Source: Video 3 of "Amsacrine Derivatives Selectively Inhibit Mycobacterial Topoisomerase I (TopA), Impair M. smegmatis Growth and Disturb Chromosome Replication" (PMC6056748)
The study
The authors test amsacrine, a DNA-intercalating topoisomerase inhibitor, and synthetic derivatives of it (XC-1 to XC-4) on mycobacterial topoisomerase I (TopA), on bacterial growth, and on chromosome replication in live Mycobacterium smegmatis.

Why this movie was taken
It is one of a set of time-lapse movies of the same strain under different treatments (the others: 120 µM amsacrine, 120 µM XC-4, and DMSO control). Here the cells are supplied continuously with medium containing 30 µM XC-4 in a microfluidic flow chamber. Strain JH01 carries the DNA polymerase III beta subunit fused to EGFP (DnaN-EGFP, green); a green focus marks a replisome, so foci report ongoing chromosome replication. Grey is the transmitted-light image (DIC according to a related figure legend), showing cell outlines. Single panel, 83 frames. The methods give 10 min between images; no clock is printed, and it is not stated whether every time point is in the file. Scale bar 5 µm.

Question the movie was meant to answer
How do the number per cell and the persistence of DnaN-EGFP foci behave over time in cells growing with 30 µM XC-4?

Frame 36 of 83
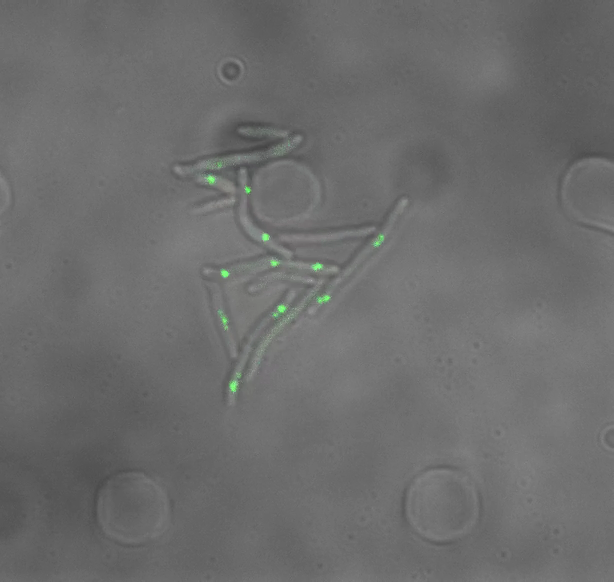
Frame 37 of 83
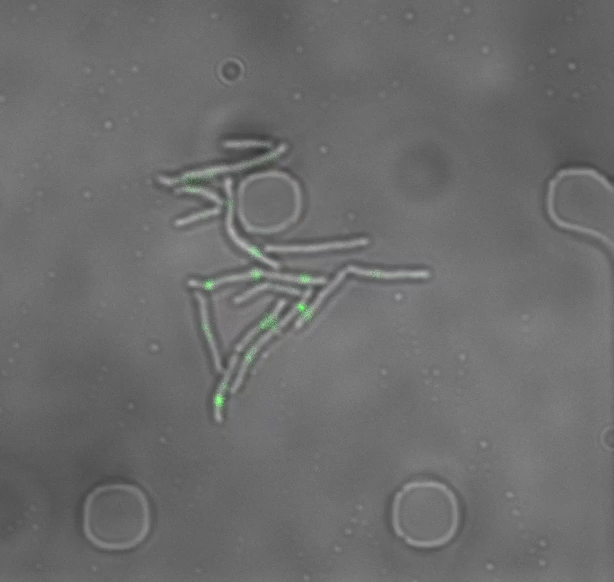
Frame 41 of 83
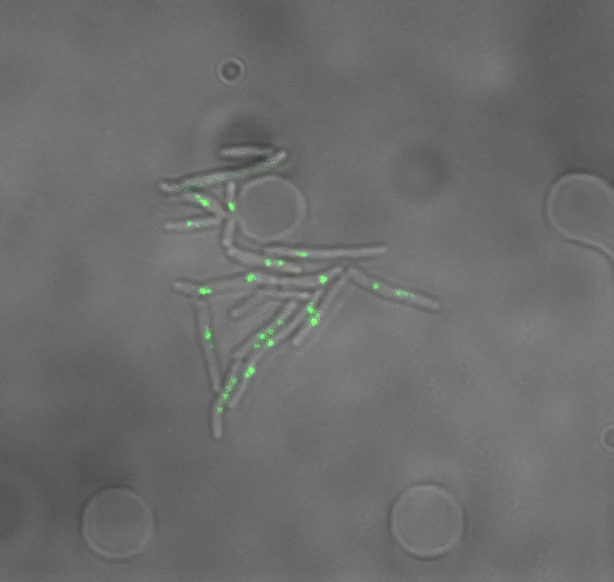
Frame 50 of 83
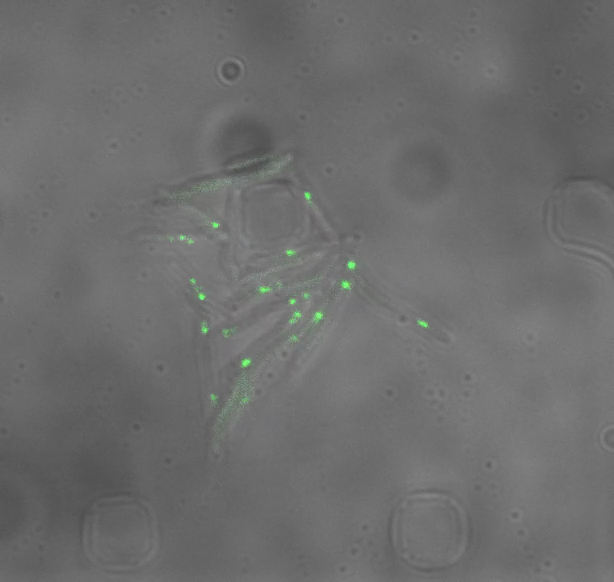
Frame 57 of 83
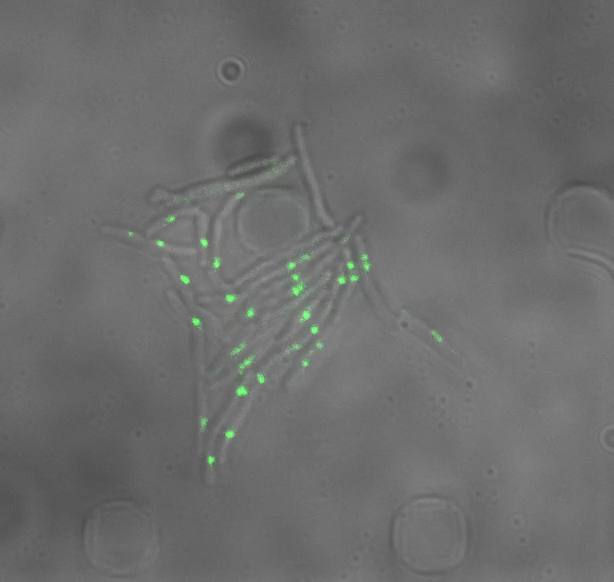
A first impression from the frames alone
Rod stays without replisomes for 4-5 h, barely lengthens, then restarts in steps and divides. Seen: diffuse DnaN from about frame 36 with little lengthening. A focus appears at the pillar-side end by frame 61, and spaced foci appear along the rest by frame 66. An abrupt fold by frame 77 leaves foci in both arms. Most other pauses followed last 10-60 min. Inference: this is a reversible arrest, with different compartments of one rod leaving it about an hour apart. Drug tolerance, damage repair or transient dormancy could explain it. No comparable cell was noted in the DMSO movie, and the 120 µM movie has several.

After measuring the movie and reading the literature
Stalled bacterium restarts DNA copying after four hours
In a chamber fed with a topoisomerase-blocking drug, one long mycobacterial cell showed no DNA-copying spots for about four hours and grew little, then regained spots at different places and split, while its short sister regained none; one cell at a higher dose did much the same.

What is untested comes first: no DNA, septum or viability marker, no washout and no replicate chamber, so the cause is inference. The case rests on one rod and one repeat.

DnaN-EGFP makes a spot where a chromosome is being copied. With 30 µM XC-4 flowing, one long Mycobacterium smegmatis rod lost its spots and showed only diffuse green from frame 35 to 59, about 250 min at 10 min per frame. Peak green fell from about 57-141 to mostly 11-33 and returned to 126 at frame 60. Neighbours kept sharp spots in the same frames. The paper gives 33±15 min for this interval in DMSO and 70±38 min at 120 µM XC-4, with no value for 30 µM.

The rod lengthened about 18% meanwhile, while a neighbour nearly doubled in 17 frames. Growth was slow already before the spots vanished, so loss of replisomes did not start the slowdown. Integrated green also fell two- to threefold, so constant DnaN content is not claimed.

Spots returned near the right tip at frame 60 and at three further places at frame 66. The middle one belongs to the rod, because it moves with the arm that folds at frame 76; the two left ones lie where cells touch. Faster lengthening began around restart, and the rod came apart between frames 73 and 76. The short sister lost its focus after frame 26 and regained none by frame 83, without growing.

At 120 µM XC-4 one cell repeats this: no focus for 47 frames, little growth, a focus at 87, a fold at 88, a second focus at about 92. Its neighbour stayed dark for 45 frames to the end, too short to call permanent. So 2 of 4 long-paused cells restarted. The DMSO movie showed no gap beyond about 3-4 frames, but it is short and was read by eye. The paper's 15.6% focus-free cells at 30 µM, near the DMSO value, suggests such pauses are rare there.

The best reading is a reversible, drug-associated hold after replication; fork collapse with repair, or a slow lineage, remains possible. 'Tolerance' and 'dormancy' are untested.

The paper counts living focus-free cells and a longer focus-free phase, but I found no such recovery in what I read. Reversible replisome loss is known for nalidixic acid after washout. What is left is recovery under continued drug: a new case of a known kind.

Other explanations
1. Fork collapse, repair and restart. For: several scattered foci before the loss; nalidixic acid dissolves replisomes reversibly. Against: the zones last about one replication period (roughly frames 18-34) and foci return one at a time at other places. Not tested; about 20%.

2. Spontaneous slow or dormant lineage, unrelated to drug. For: rod and sister pause together, and so do two neighbouring cells at 120 µM; DMSO movie is short. Against: not seen in DMSO, seen in both XC-4 movies. About 12%.

3. Local effect of pillar contact or the out-of-focus body beside the rod. Against: the 120 µM cells touch no pillar. About 5%.

4. Focus, bleaching or display artefact. Against: neighbours keep sharp foci in the same frames. Display thresholding can explain part of the fall in integrated green, not the missing foci. Under 3%.

5. Restarting foci belong to neighbours. Excluded for the middle focus, unlikely for the right tip, open for the two left foci. This would change the count of restarts, not the pause.

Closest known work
Nearest opened: PMC6761567 (passages). M. smegmatis in microfluidics with DnaN reporters; nalidixic acid stops growth and dissolves replisomes; after washout replisomes return, about 70% at the same site. Same: reversible replisome loss with growth arrest. Left as new: recovery in 2 cells while the TopA inhibitor was still supplied, 4-8 h, with staggered foci just before or around separation.

PMC6056748 (source, opened in passages and figures): counts focus-free cells and a longer D+B at 120 µM; not this sequence.

PMC13155453 (passages): serine-hydroxamate-arrested M. smegmatis has swollen poles and regrows after a lag following washout; no replisome marker in the passages read.

PMC4909757, PMC5005932 (not opened, abstract openings): starved M. smegmatis becomes septated and multinucleoid and can separate into single-nucleoid cells; starvation, not a drug.

PMC5338351 (not opened): multifork replication in mycobacteria. PMC8069432 (not opened): another topoisomerase inhibitor and M. smegmatis replication; overlap unchecked.

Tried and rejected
Defocus at frame 37, bleaching and duplicated frames: checked, rejected as causes. Constant DnaN content: dropped, since integrated green fell about two- to threefold during the pause. Sister asymmetry as a general rule: dropped, since the second pair at 120 µM is cut off by the end of the movie. Side projection at frames 60-70 as a true branch: not claimed, crowding. Frequency per treatment: not measured, since crowding defeated tracing every cell; DMSO gaps are by eye.

